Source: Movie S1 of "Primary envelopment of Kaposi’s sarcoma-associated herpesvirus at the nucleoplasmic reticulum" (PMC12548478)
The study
The authors ask how newly made capsids of Kaposi's sarcoma-associated herpesvirus (KSHV) leave the nucleus. They use electron microscopy, immunostaining and live imaging, with attention to the nucleoplasmic reticulum (NR), which is infoldings of the nuclear membrane into the nucleus.

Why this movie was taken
Electron micrographs are static, so the authors labelled DNA to follow it live. Human iSLK cells carrying KSHV (BAC16) were switched from latency to lytic replication with doxycycline and sodium butyrate. They were given the nucleotide VdU at 40 h and the dye PINK from 44 to 48 h, and filmed at 72 h. Red: PINK on DNA made during the pulse. Green: DiOC6, a polar lipid dye marking the nuclear membrane and other cell membranes (the methods section names a different lipid dye, BDP 630/650). Spinning-disk z-stacks, seven slices, 100x oil, about 46 s apart. The movie is a tour of one 3D dataset: it steps through time points and rotates the cell, so view changes are not cell movement. Some frames show green only. A cursor is visible. Clock is h:min:s; scale bar 2 µm.

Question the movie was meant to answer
Where is the labelled DNA relative to the stained membranes in and around the nucleus, and does its position change over minutes?

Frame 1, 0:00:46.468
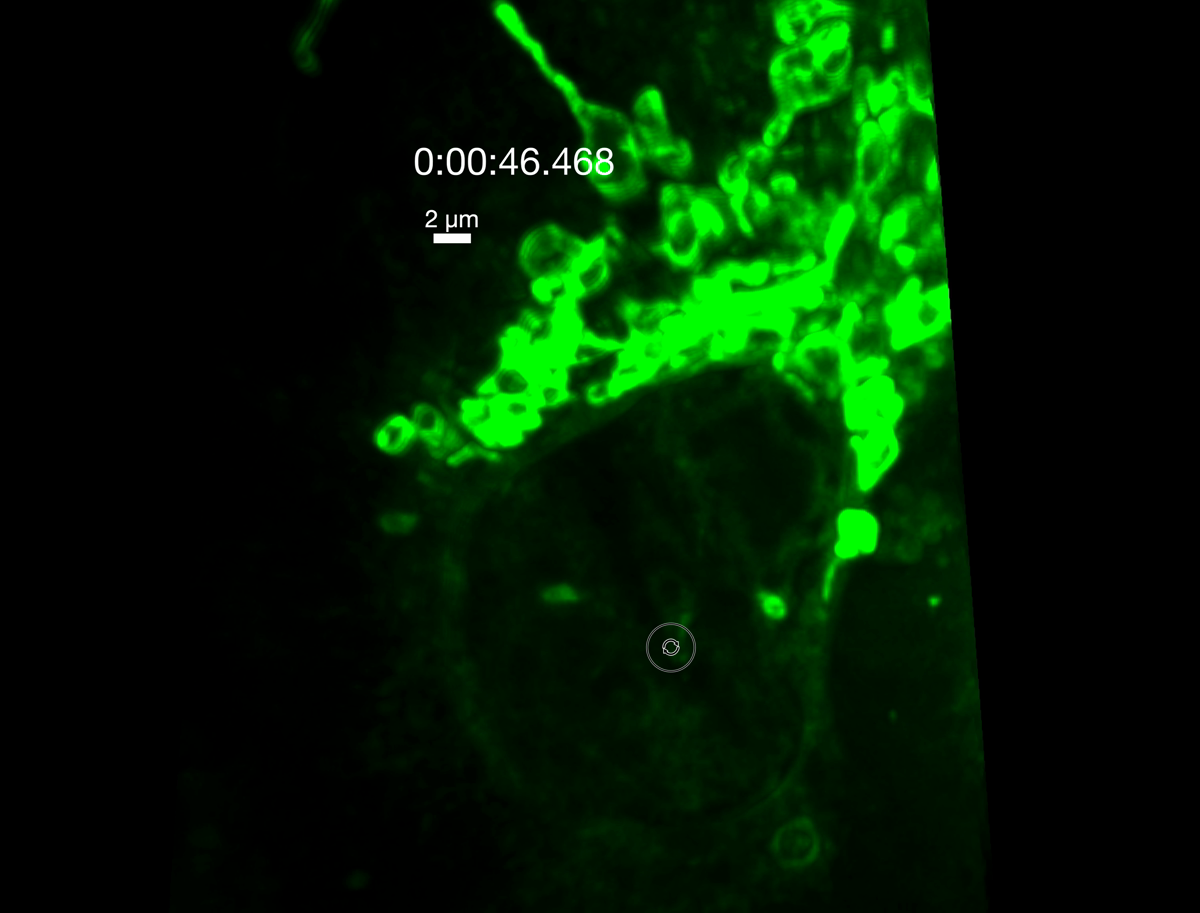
This is a human cell in which KSHV has been switched from latency to lytic replication. The virus copies its genome in the nucleus and packages it into capsids too large for nuclear pores. In herpesviruses generally, capsids bud through the inner nuclear membrane and then fuse with the outer one to reach the cytoplasm. Infoldings of the envelope, the NR, could bring that exit surface deep into the nucleus. The experiment asks where DNA made at 44-48 h lies relative to membranes a day later; PINK could also report host DNA synthesized during the pulse.

At 72 h the nucleus is still bounded by a faint, largely traceable DiOC6 rim, roughly 20 µm across. Far brighter membranes crowd against one side of it as tubules, rings and fused-looking clumps. These are probably mitochondria and ER, since DiOC6 favours polarized mitochondria, and the rings may be swollen organelles or vesicles. Within the nuclear outline, two compact membrane spots and some faint strands stand out from a dark nucleoplasm. They may be NR, but cytoplasmic membrane lying above or below the nucleus could look the same in this view. Only the membrane channel is shown, so the DNA's position is not yet known.

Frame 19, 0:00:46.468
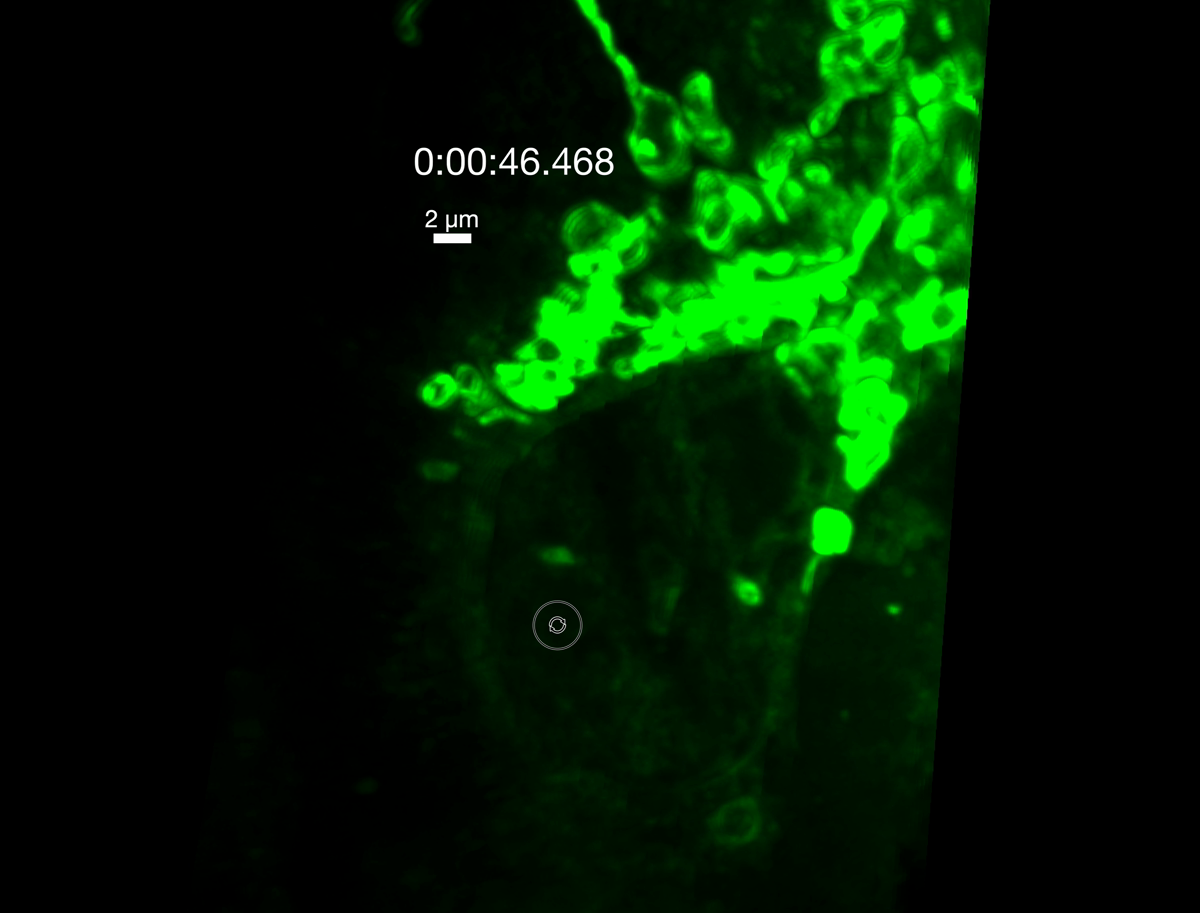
The cell has not moved on in time: the clock stays at 0:00:46.468, and the same volume is simply turned, so no organelle has moved or changed shape. The turn does give some depth information. Over the cytoplasm, a compact membrane body gradually appears within the outline of a large teardrop-shaped ring. The ring and body probably lie partly at different depths, which warns that apparent contacts in the crowded perinuclear membranes may be overlap.

The two compact membrane spots stay inside the nuclear rim and shift almost in step with it and with the neighbouring membrane clumps. A faint, narrow loop between them also persists. That fits membrane lying near the level of the rim, as an NR infolding would, and slightly weakens the idea of organelles far above or below. The turn is small and the stack thin, however, and no connection to the envelope is visible, so NR remains a guess. DNA is still not shown.

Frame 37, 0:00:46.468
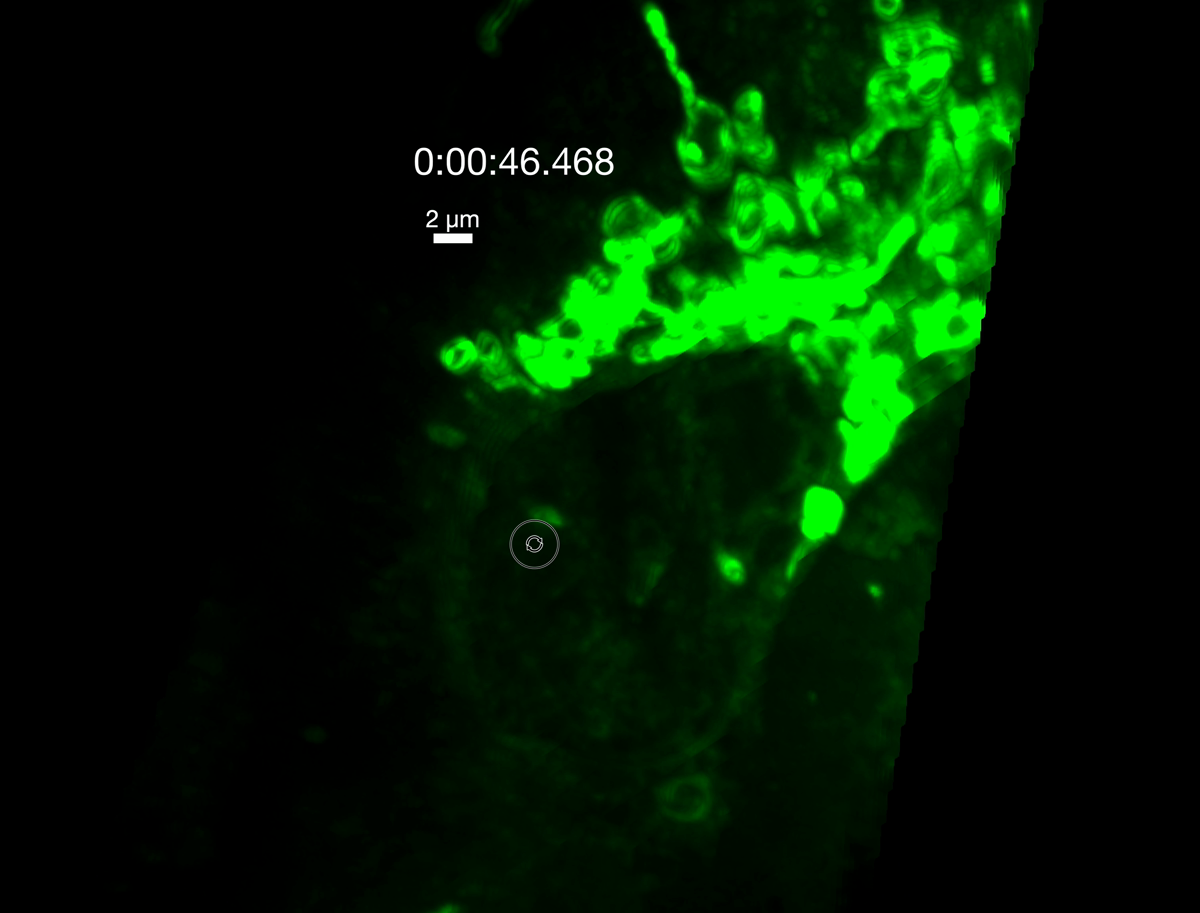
The cell is still held at the same instant, with the clock at 0:00:46.468, so neither nucleus nor organelles have changed; the volume is only being turned further. This turn is mostly within the plane of view. The intranuclear spots, the faint loop between them, the rim and the cytoplasmic clumps swing round almost as one sheet, which barely tests depth, so the case for NR over membrane above or below the nucleus is no stronger than before.

The envelope can be followed around the nuclear pole opposite the crowded organelles, with no obvious break. A dim ring of membrane, about 2-3 µm across, sits just outside it, probably a vesicle or swollen organelle in the cytoplasm. The straight border that appears abruptly beside the clump flanking the nucleus is probably a rendering effect, not new membrane. PINK is still not shown, so labelled DNA cannot yet be placed.

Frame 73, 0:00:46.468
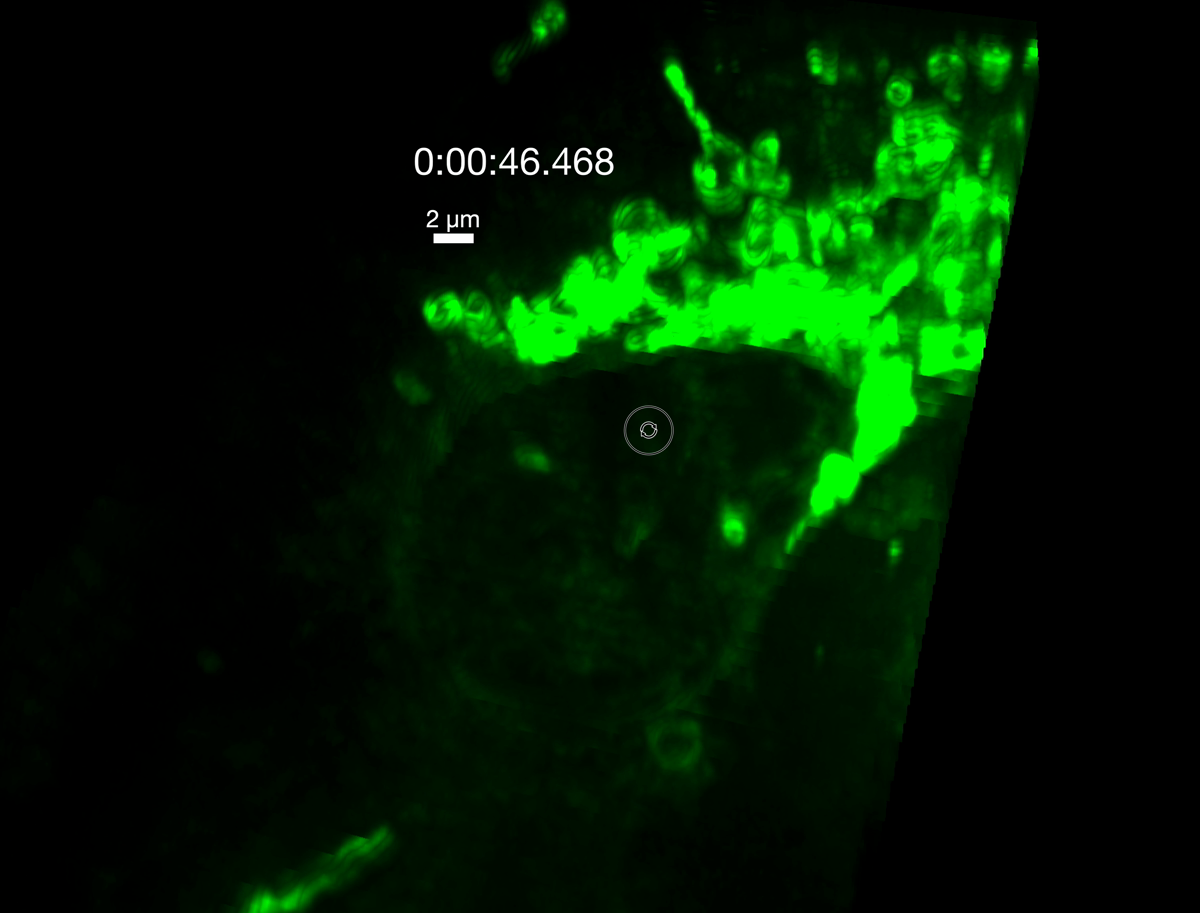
The cell remains at one instant, with the clock still at 0:00:46.468, so the membranes have not remodelled. The volume is now tipped as well as swung round, and this separates neighbours by depth better than the last turn did. Beside the nucleus, a rounded membrane body that stood apart from the flanking clump now runs into it. That is overlap, not fusion. The repeated contours now seen in the cytoplasmic rings are probably successive optical slices, not multilayered membrane.

Within the nuclear outline, both membrane spots and the faint loop persist, but the loop shifts away from the line joining the spots, from about 2.0 to 2.5 µm. Tilting membranes that shared one level would not part them this way, so they probably differ in depth. Infoldings at several levels of the nucleus would fit, but so would organelles over or under it; no stalk to the envelope is visible. The rim looks more diffuse because it is tilted, not because the envelope has broken down. Elongated membranes beyond the nuclear pole have merely come into view; they may be mitochondria, possibly of a neighbouring cell. Labelled DNA is still not shown.

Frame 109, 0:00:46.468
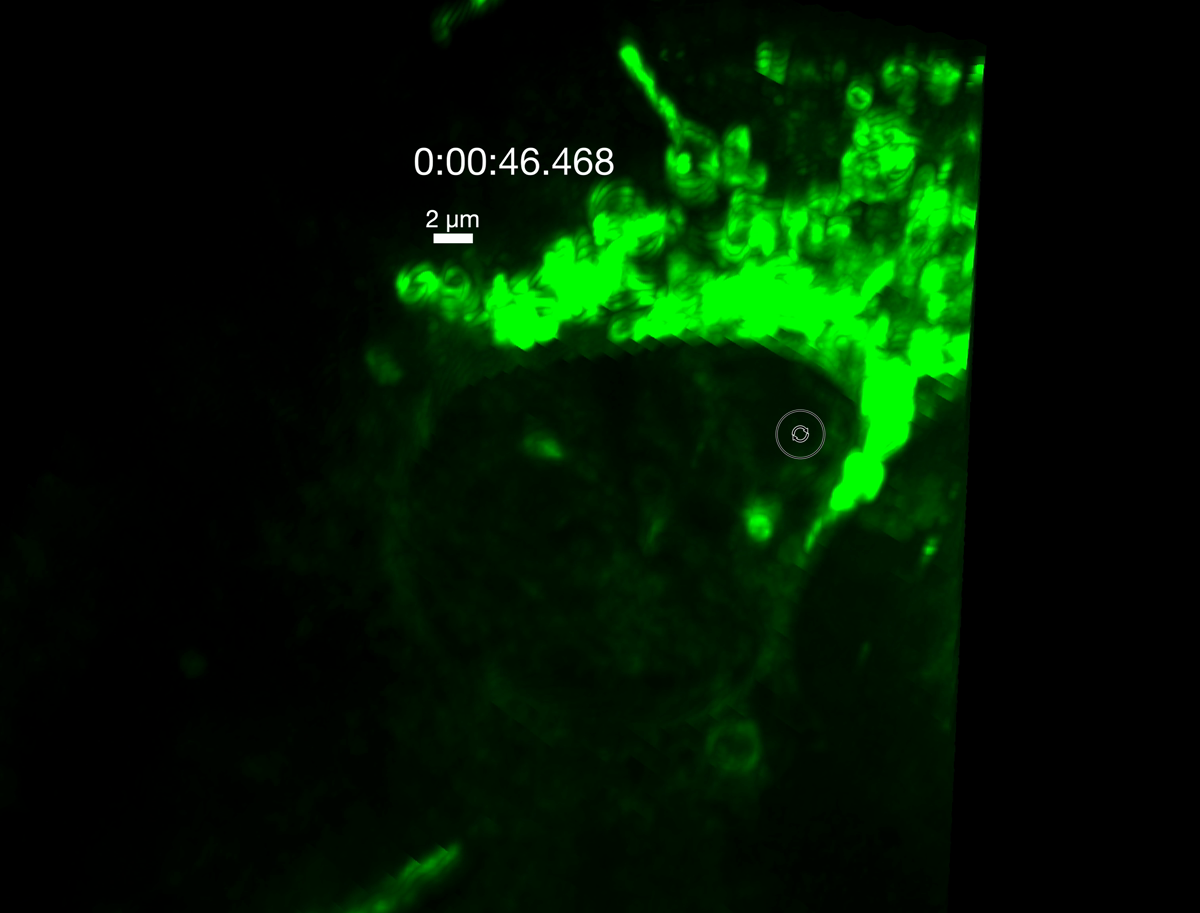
The cell is still held at 0:00:46.468, so the membranes have had no time to move. The volume swings further within the plane of view at much the same tilt, and the nuclear rim sharpens, clearest on the side away from the crowded organelles. This supports the earlier view that its blur came from tilt rather than envelope breakdown.

Both intranuclear membrane spots and the loop persist, the spots spreading slightly. The loop stays about 2.5 µm off the line joining them, so this swing adds little about their depths. No stalk to the envelope appears, and NR and organelles above or below the nucleus both remain possible. The flanking membrane tapers along the nuclear edge, lying between it and a dark, smooth-bordered area, which may be a neighbouring nucleus or a large vacuole. PINK is still not shown, so labelled DNA cannot be related to any of these membranes.

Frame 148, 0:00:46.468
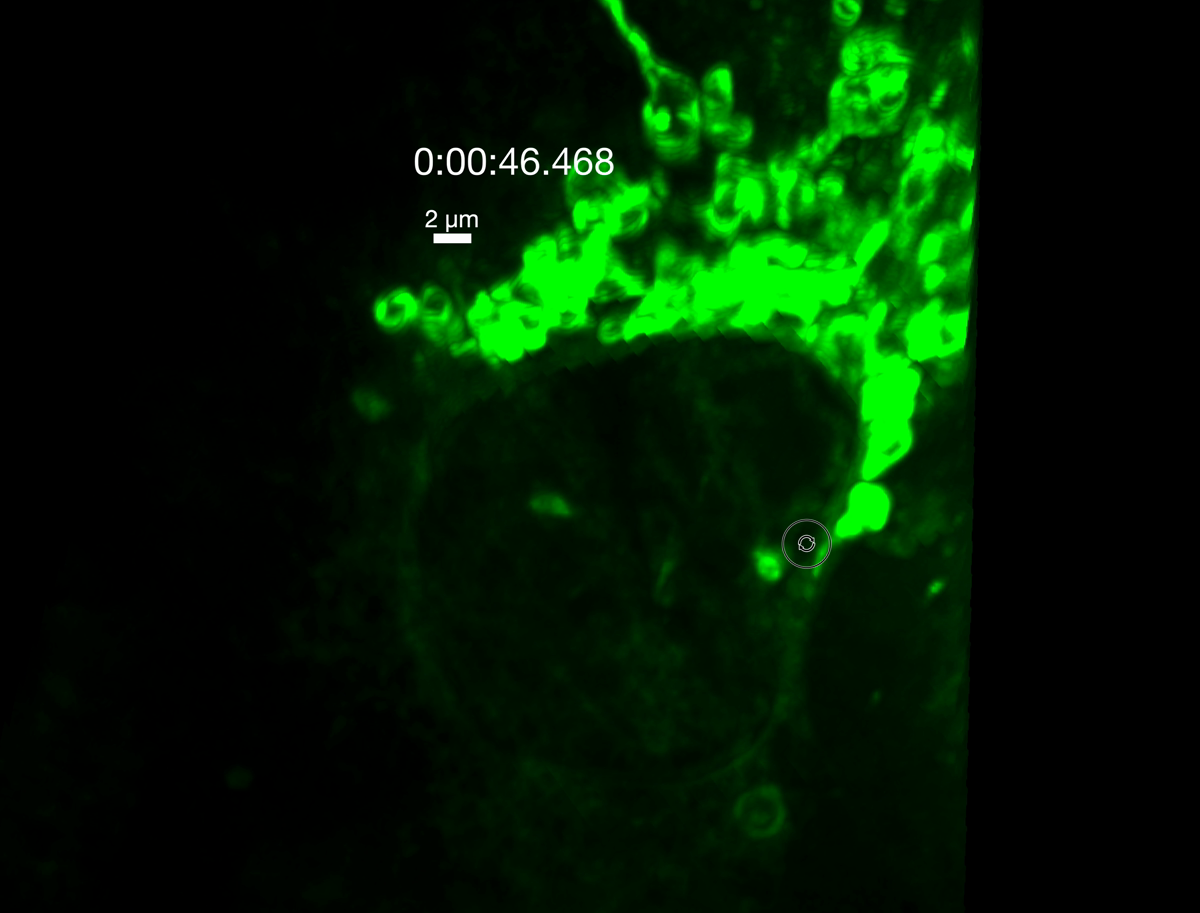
The cell is still held at 0:00:46.468, so this is again one set of membranes, now turned partway back toward face-on. The perinuclear organelles separate. The flanking membrane, which looked like one tapering sheet along the nuclear edge, resolves into an elongated body with a small unstained lumen and a rounded body beside it. Parts of the clump beside the nucleus open into rings, and the repeated contours in the cytoplasmic rings fade, supporting optical slices rather than multilayered membrane. Much of the earlier "fused" look was therefore overlap. Swollen mitochondria or vesicles remain likely, though DiOC6 cannot tell them apart.

The nucleus opens out within a faint but traceable rim. The strand between the two intranuclear spots reads better as a narrow loop with a dark centre, as a thin infolding enclosing cytoplasm might look. One spot lies roughly 2-3 µm inside the envelope, with no stalk visible, so NR is still a guess. PINK is not shown, so the DNA remains unplaced.

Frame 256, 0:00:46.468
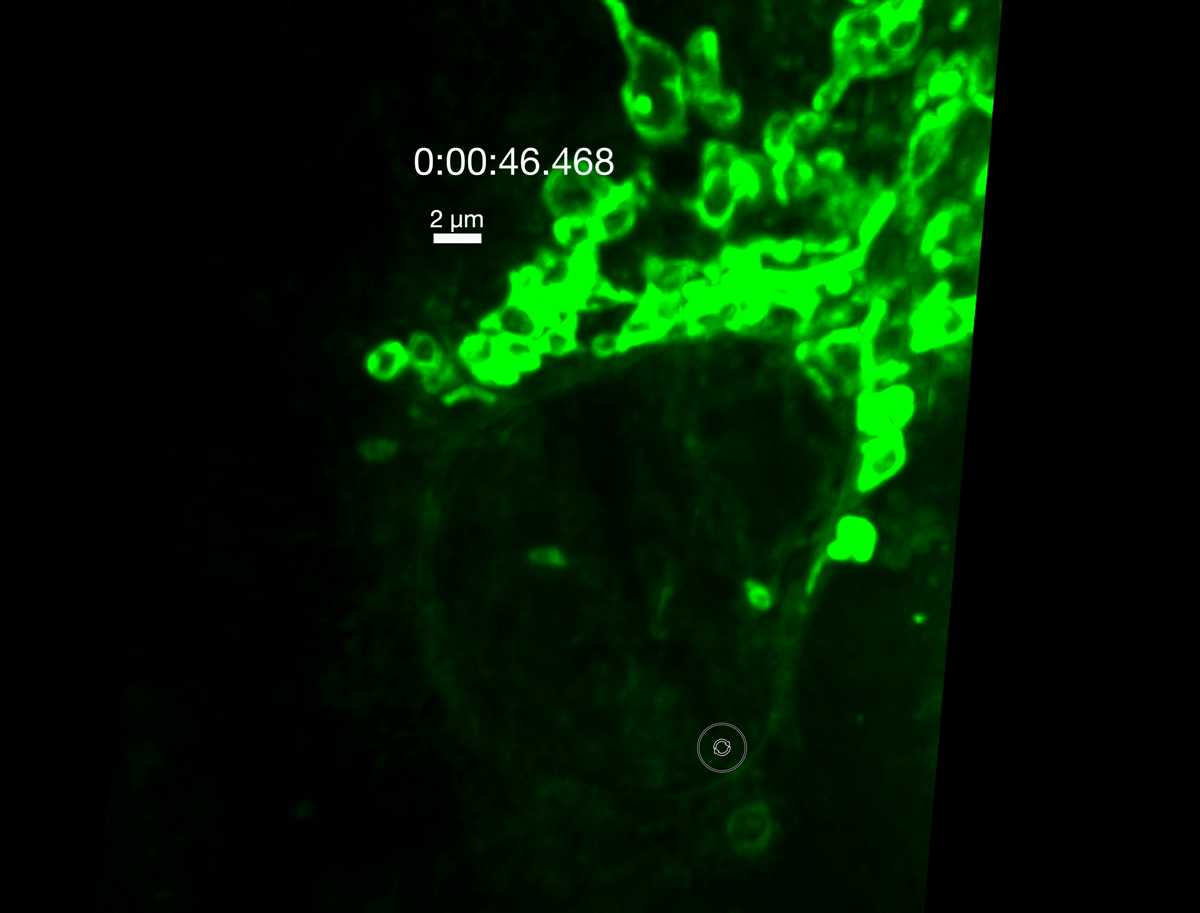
The cell is still held at 0:00:46.468, so no organelle has moved. The turn continues until the stack is seen almost face-on, then stops. The crowded perinuclear membranes now resolve into branched tubules and small rings with dark lumens, and the flanking rounded body stands clear of the elongated one again. Tubular mitochondria, some swollen, mixed with ER or vesicles probably explain this.

Part of the faint envelope is now visible beneath the clump at the nuclear shoulder, and most of the clump appears to sit beside the nucleus, pressed against the envelope. A thin bright strand runs along the nuclear edge near one intranuclear spot, yet the two remain separate, about 2-3 µm apart, with no stalk between them.

As the stack flattens, the faint loop returns toward the line joining the two spots, from about 2.2 to 1.4 µm off it. That again indicates that these membranes differ in depth. NR remains unproven, and without PINK the DNA is unplaced.

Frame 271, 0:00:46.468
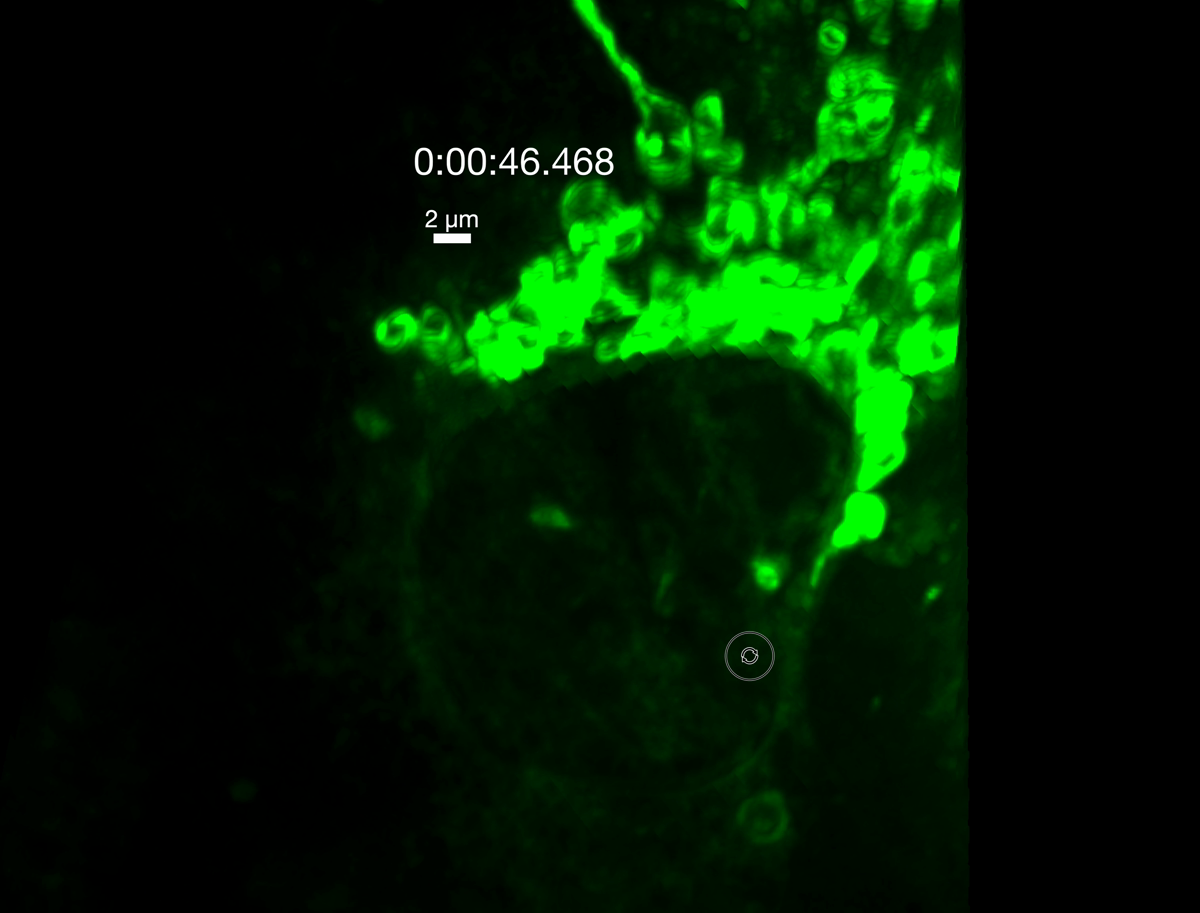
The cell is still held at 0:00:46.468, so none of these changes is organelle behaviour. The volume is tipped away from face-on again, and the branched tubules and rings beside the nucleus merge back into dense clumps. The rounded body flanking the envelope again joins the elongated one above it and the thin strand below, which is overlap, not fusion.

At the nuclear shoulder, short tubules that seemed to reach inside the nuclear outline now blend into the flanking clump. They may be cytoplasmic organelles above or below the nuclear edge, and could mimic NR, but the border there is stepped by the rendering, so this is weak evidence.

Both intranuclear spots and the faint loop persist, and the spot nearer the envelope remains separate from the strand. The deeper spot shifts toward the clump and the loop moves from about 1.4 to 2.0 µm off the line joining the spots, more than an in-plane swing could produce. These membranes therefore differ in depth, though neither is thereby shown to be NR. PINK is still not shown, leaving the DNA unplaced.

